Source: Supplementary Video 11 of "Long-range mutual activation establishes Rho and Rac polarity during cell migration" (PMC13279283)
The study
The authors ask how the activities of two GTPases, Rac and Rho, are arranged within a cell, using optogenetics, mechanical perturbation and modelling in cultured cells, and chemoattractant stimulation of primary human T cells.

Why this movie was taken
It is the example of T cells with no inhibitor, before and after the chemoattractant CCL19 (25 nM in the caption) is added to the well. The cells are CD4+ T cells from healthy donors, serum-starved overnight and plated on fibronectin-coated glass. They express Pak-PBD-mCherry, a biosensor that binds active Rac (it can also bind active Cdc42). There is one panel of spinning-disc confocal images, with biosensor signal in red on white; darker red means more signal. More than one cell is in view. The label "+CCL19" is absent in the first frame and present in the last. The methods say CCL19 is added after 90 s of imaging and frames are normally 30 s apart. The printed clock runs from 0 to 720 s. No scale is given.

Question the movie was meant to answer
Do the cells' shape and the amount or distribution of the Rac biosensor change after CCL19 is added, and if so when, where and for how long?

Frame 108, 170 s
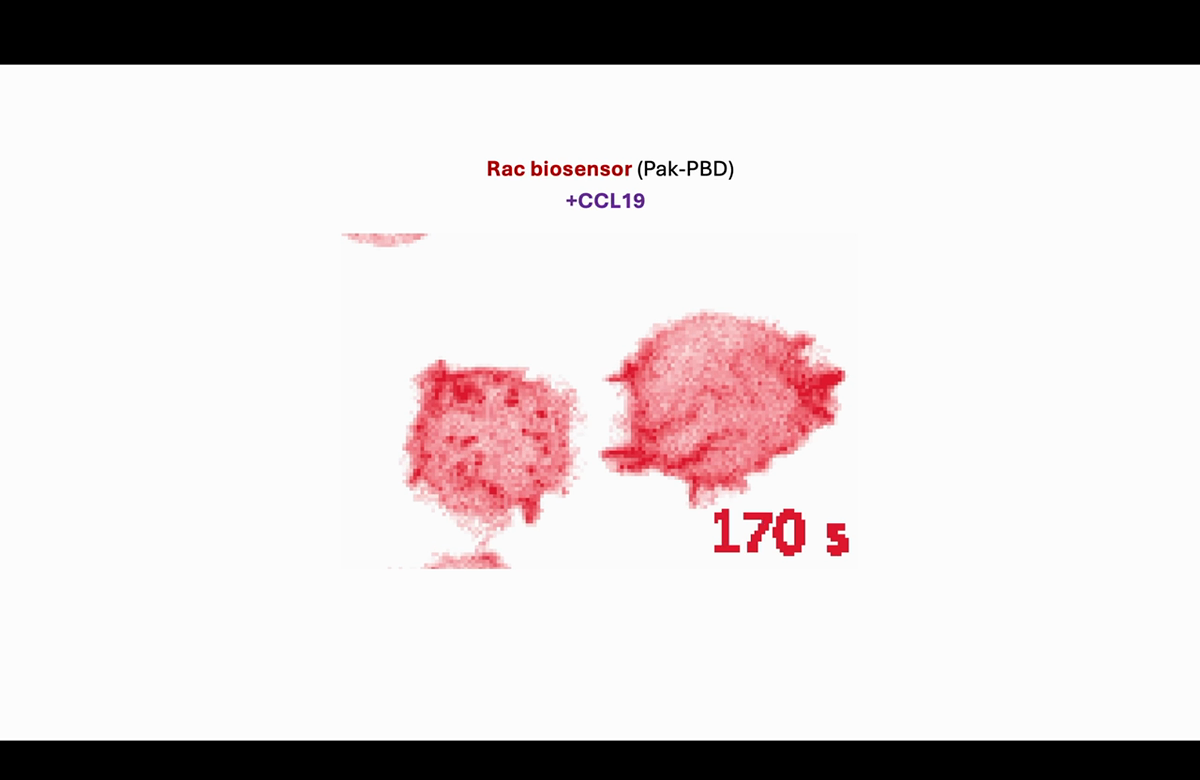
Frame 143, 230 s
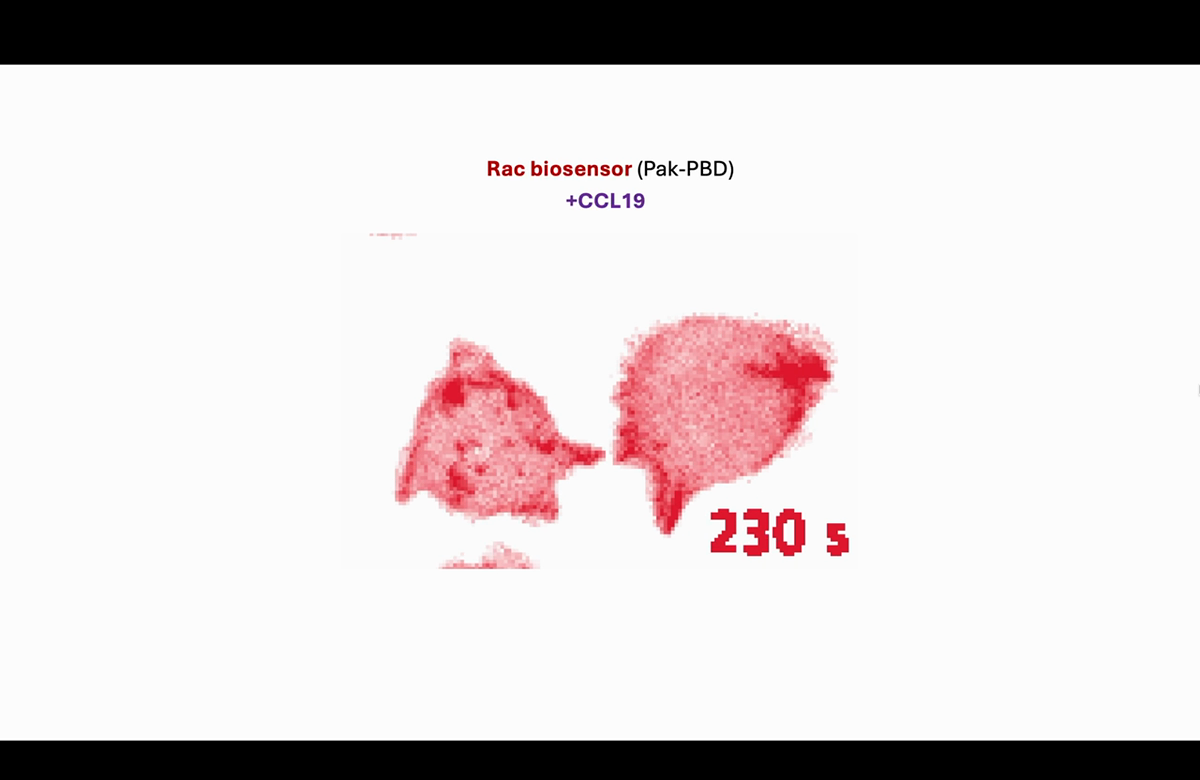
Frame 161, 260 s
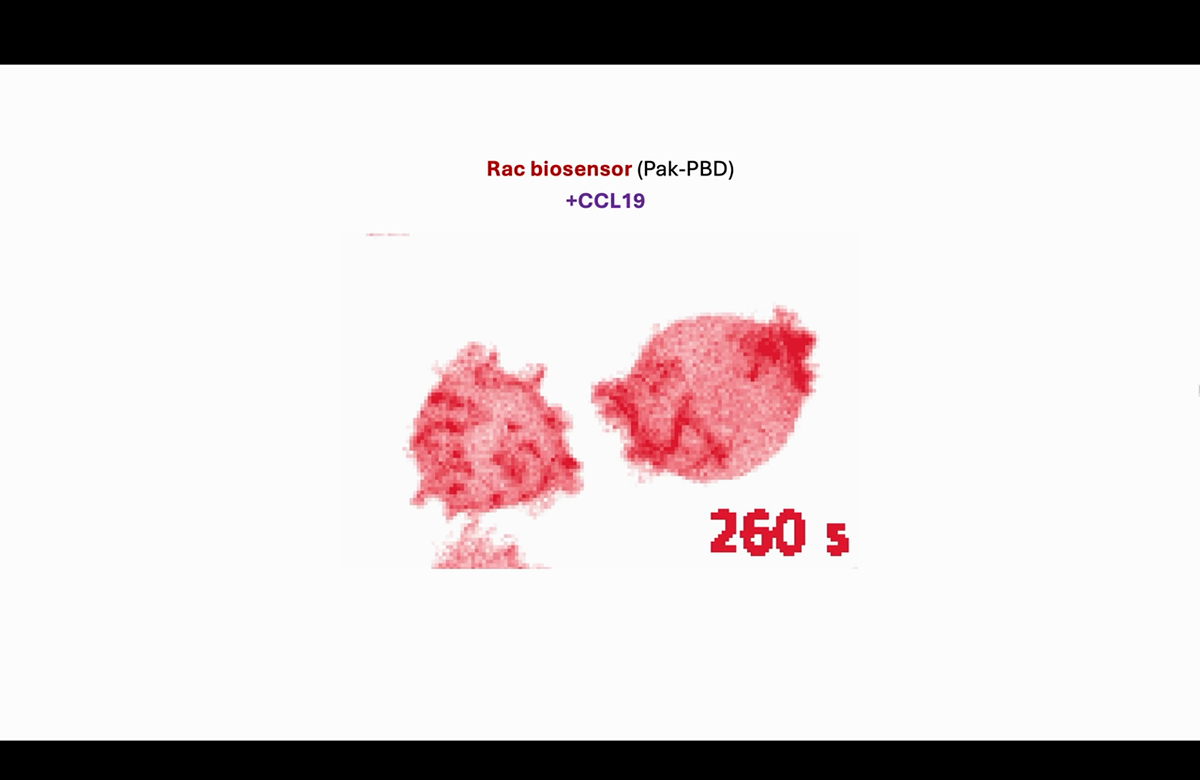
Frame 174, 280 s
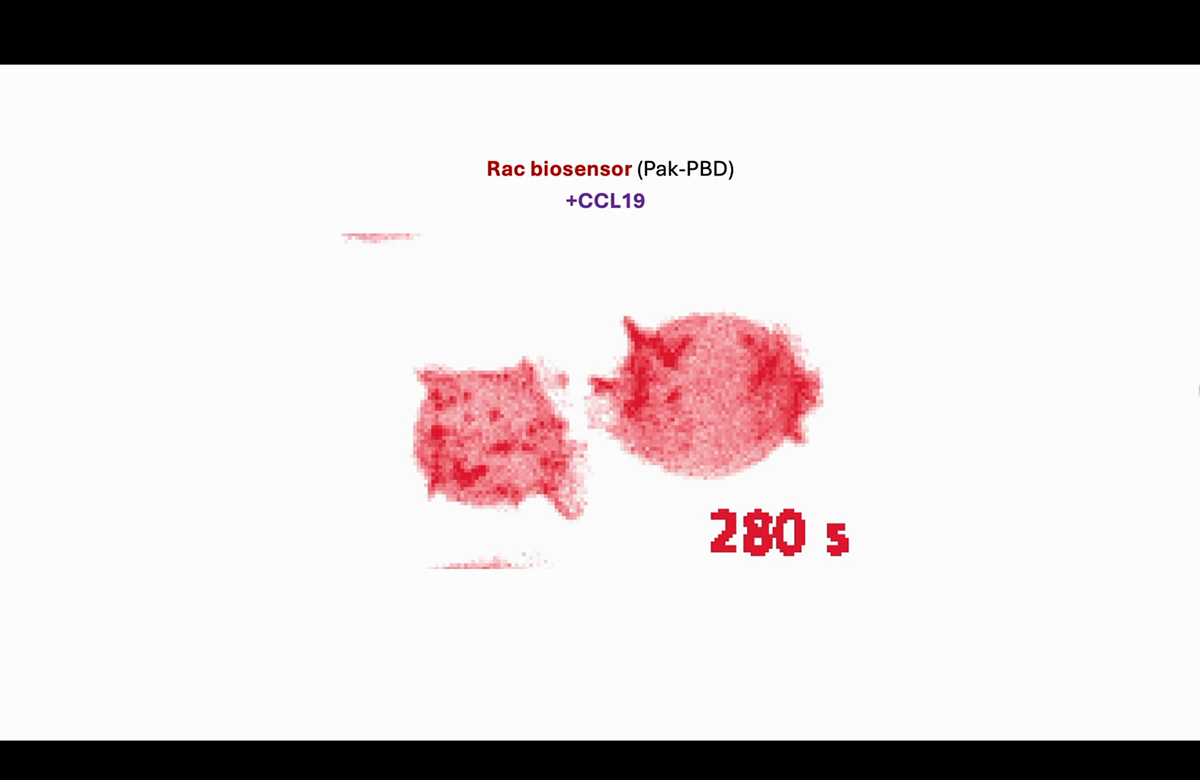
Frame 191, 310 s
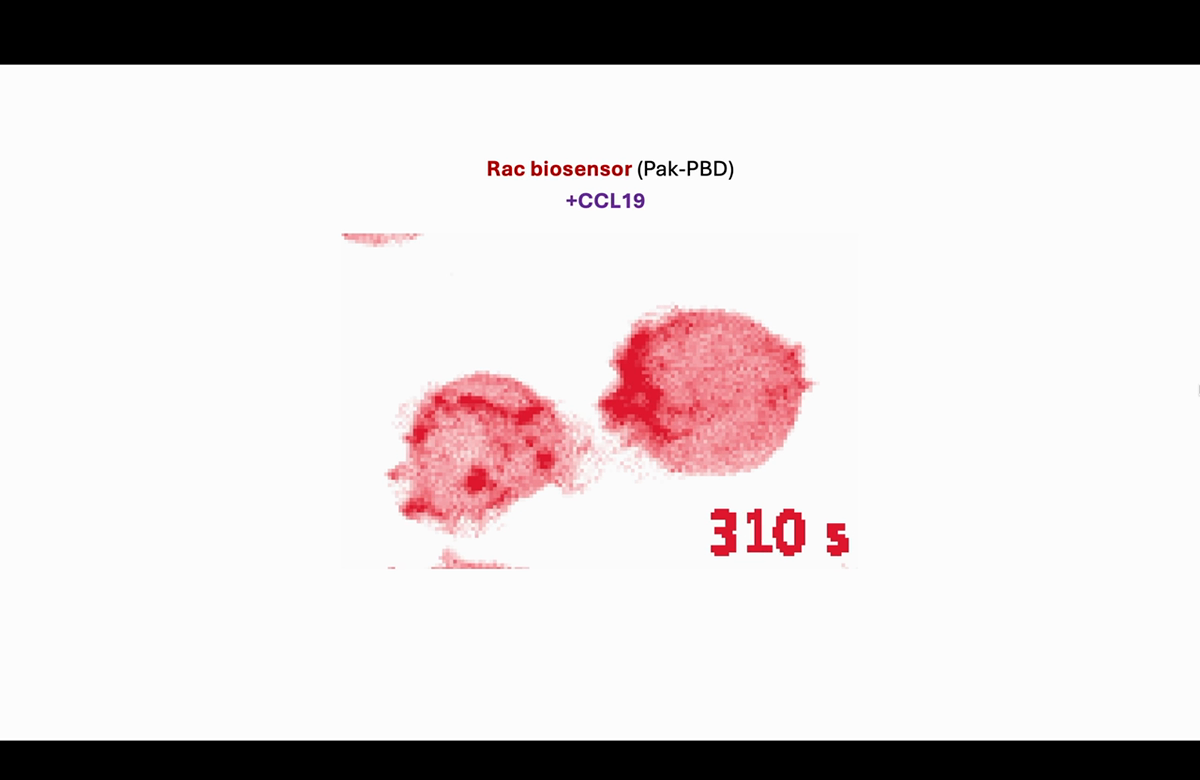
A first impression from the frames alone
The less stable of two competing fronts wins. Seen: the far end keeps a dense patch through about 280 s, while the end near the smaller cell keeps replacing spikes, tapered projections, veils and ridges. Yet between 290 and 310 s the near end becomes dominant and the far end fades, and by 340 s the near band is the only front. Expected: in simple competition for a shared activator, the stronger and steadier zone should usually win. Inference: protrusion turnover, local adhesion, nearness to a neighbour, or refractoriness building up at the long-lived end could reverse the outcome. The switch takes tens of seconds after nearly two minutes of coexistence. This is a sharper puzzle than coexistence alone, but rests on one cell and clipped signal.

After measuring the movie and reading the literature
One T cell's larger front gave way
After a chemical attractant was added, one human T cell held two opposite active fronts, and the smaller, less steady one took over within about 30 seconds; why it did so, and whether the larger one weakened first, cannot be told from this movie.

What could not be tested comes first. This is one handover in one cell, with clipped display, one view, a neighbour nearby and no Rho, tension or adhesion signal. No other movie of this paper that I opened contains a comparable event (0 of 2). The cause is therefore untested.

What is seen is simple. After CCL19 the large T cell held two opposed Rac-sensor fronts. The far one had the larger bright area in all nine images from 170 to 250 s in 104 of 108 analysis settings, and its patch was steadier. The near end overtook at 270-280 s in the same number of settings, and by 290-300 s the far end was almost dark. The reader was right that the larger, steadier end lost, but the switch came earlier than stated. The lead was also younger than implied: before 170 s neither end led steadily.

The natural next question is whether the far front weakened first, which would remove the paradox. I first thought so. The extra test does not settle it. With thresholds tied to the cell's median the far front declines first. With fixed thresholds it barely declines by 240-260 s, and the near end is already rising by 260-270 s. I withdraw the stronger claim.

One event does precede the switch: the cell, at its longest, shortened from 285 to 239 pixels between 240 and 250 s, while its neighbour's area hardly changed. Late commitment after stretching is how two-fronted HL-60 cells are known to decide, so I put this first, at about 35%. But shortening is not a reliable trigger here: five sizeable drops gave one handover, two losses of the front without a change of pole, and two with neither. Local Rac refractoriness, known in HL-60 cells, is possible, but the later front regrew on the same broad side. Contact with the neighbour is possible too, though contact at 180 and 220 s brought no lasting growth.

The paper reports sustained polarization as a mean of 30 cells with hand-chosen fronts. Extended Data Fig. 9E seems to show this cell at 160 and 460 s, either side of the switch (matched by eye). I found no mention of the switch.

Verdict: a real event in one T cell, and an unforced example of front competition already studied in HL-60 cells. That early lead need not predict the winner is already published, so the surprise is modest. Many isolated, unclipped, two-fronted T cells would be needed to learn what chooses the front.

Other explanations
1. Refractoriness from local negative feedback on Rac at the longer-held end (about 25%, untested). For: known in HL-60 cells, with a 90 s recovery half-time and fronts proposed to lose power to suppress distant sites. Against: the far decline is small with absolute thresholds; the later front regrew on the same broad side within tens of seconds.
2. Neighbour contact or signal favours the near end (about 20%, untested). For: gap 1-8 px at several times, and the front later abuts the neighbour. Against: contact at 180 and 220 s (gap 1 px) gave no lasting near growth; gap was 15-23 px at 270-280 s; the front then moved away, gap 35-49 px at 390-420 s.
3. Chance between ends that had become similar (about 15%). For: areas of 1307 and 999 px at 270 s; no correlation between ends at 100-270 s (Spearman 0.07). It overlaps the first two accounts.
4. Focus or 3D artefact (about 5%). Against: the neighbour's area hardly changed and the far outline became smooth. Not excluded with one view.
5. Clipping or display scaling (under 5% for the switch). All six thresholds give it. It does leave the true peak ranking open, so the reader's refuting case, more active Rac at the near end throughout, is contradicted only for displayed area at 170-250 s.

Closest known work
Nearest: PMC10150694 (Hadjitheodorou et al., opened). Same: two fronts, late decision after stretch, early asymmetry not amplified, losing edge retracts and becomes refractory. Differs: HL-60 cells in forked channels, Cdc42 sensor. Left as new: one unforced example in a T cell with opposed fronts.
PMC10553818 (Town and Weiner 2023, opened): HL-60 cells with two opposed PI3K light spots choose one, early PIP3 does not predict which; reversals in 48% of cells with spots at 45 degrees but 8% at 90 degrees; Rac recovery half-time 90 s. Same sensor, similar timescale. Differs: imposed light; the 8% figure is for opposed spots, so reversal is uncommon in the geometry most like this one.
Abstract only: PMC4900667 (tension limits secondary fronts), PMC4728132 (yeast sites compete to one), PMC2928276 (T cells with multiple lamellipodia after receptor activation).

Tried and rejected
Withdrawn: that the far front clearly fails first; true with relative thresholds, mostly not with absolute ones. Rejected: a 290-310 s switch (270-280 s in 104 of 108 settings). Rejected: a mirror-like tug of war during coexistence (Spearman 0.07; the -0.58 over 100-340 s includes the switch itself). Weakened: shortening as a general trigger (1 handover and 2 same-side losses after 5 drops); contact as a simple trigger. Judged unlikely: a shared focus jump. Corrected: my statement that the small cell never has two opposed sectors; it does in 3 of 37 images.

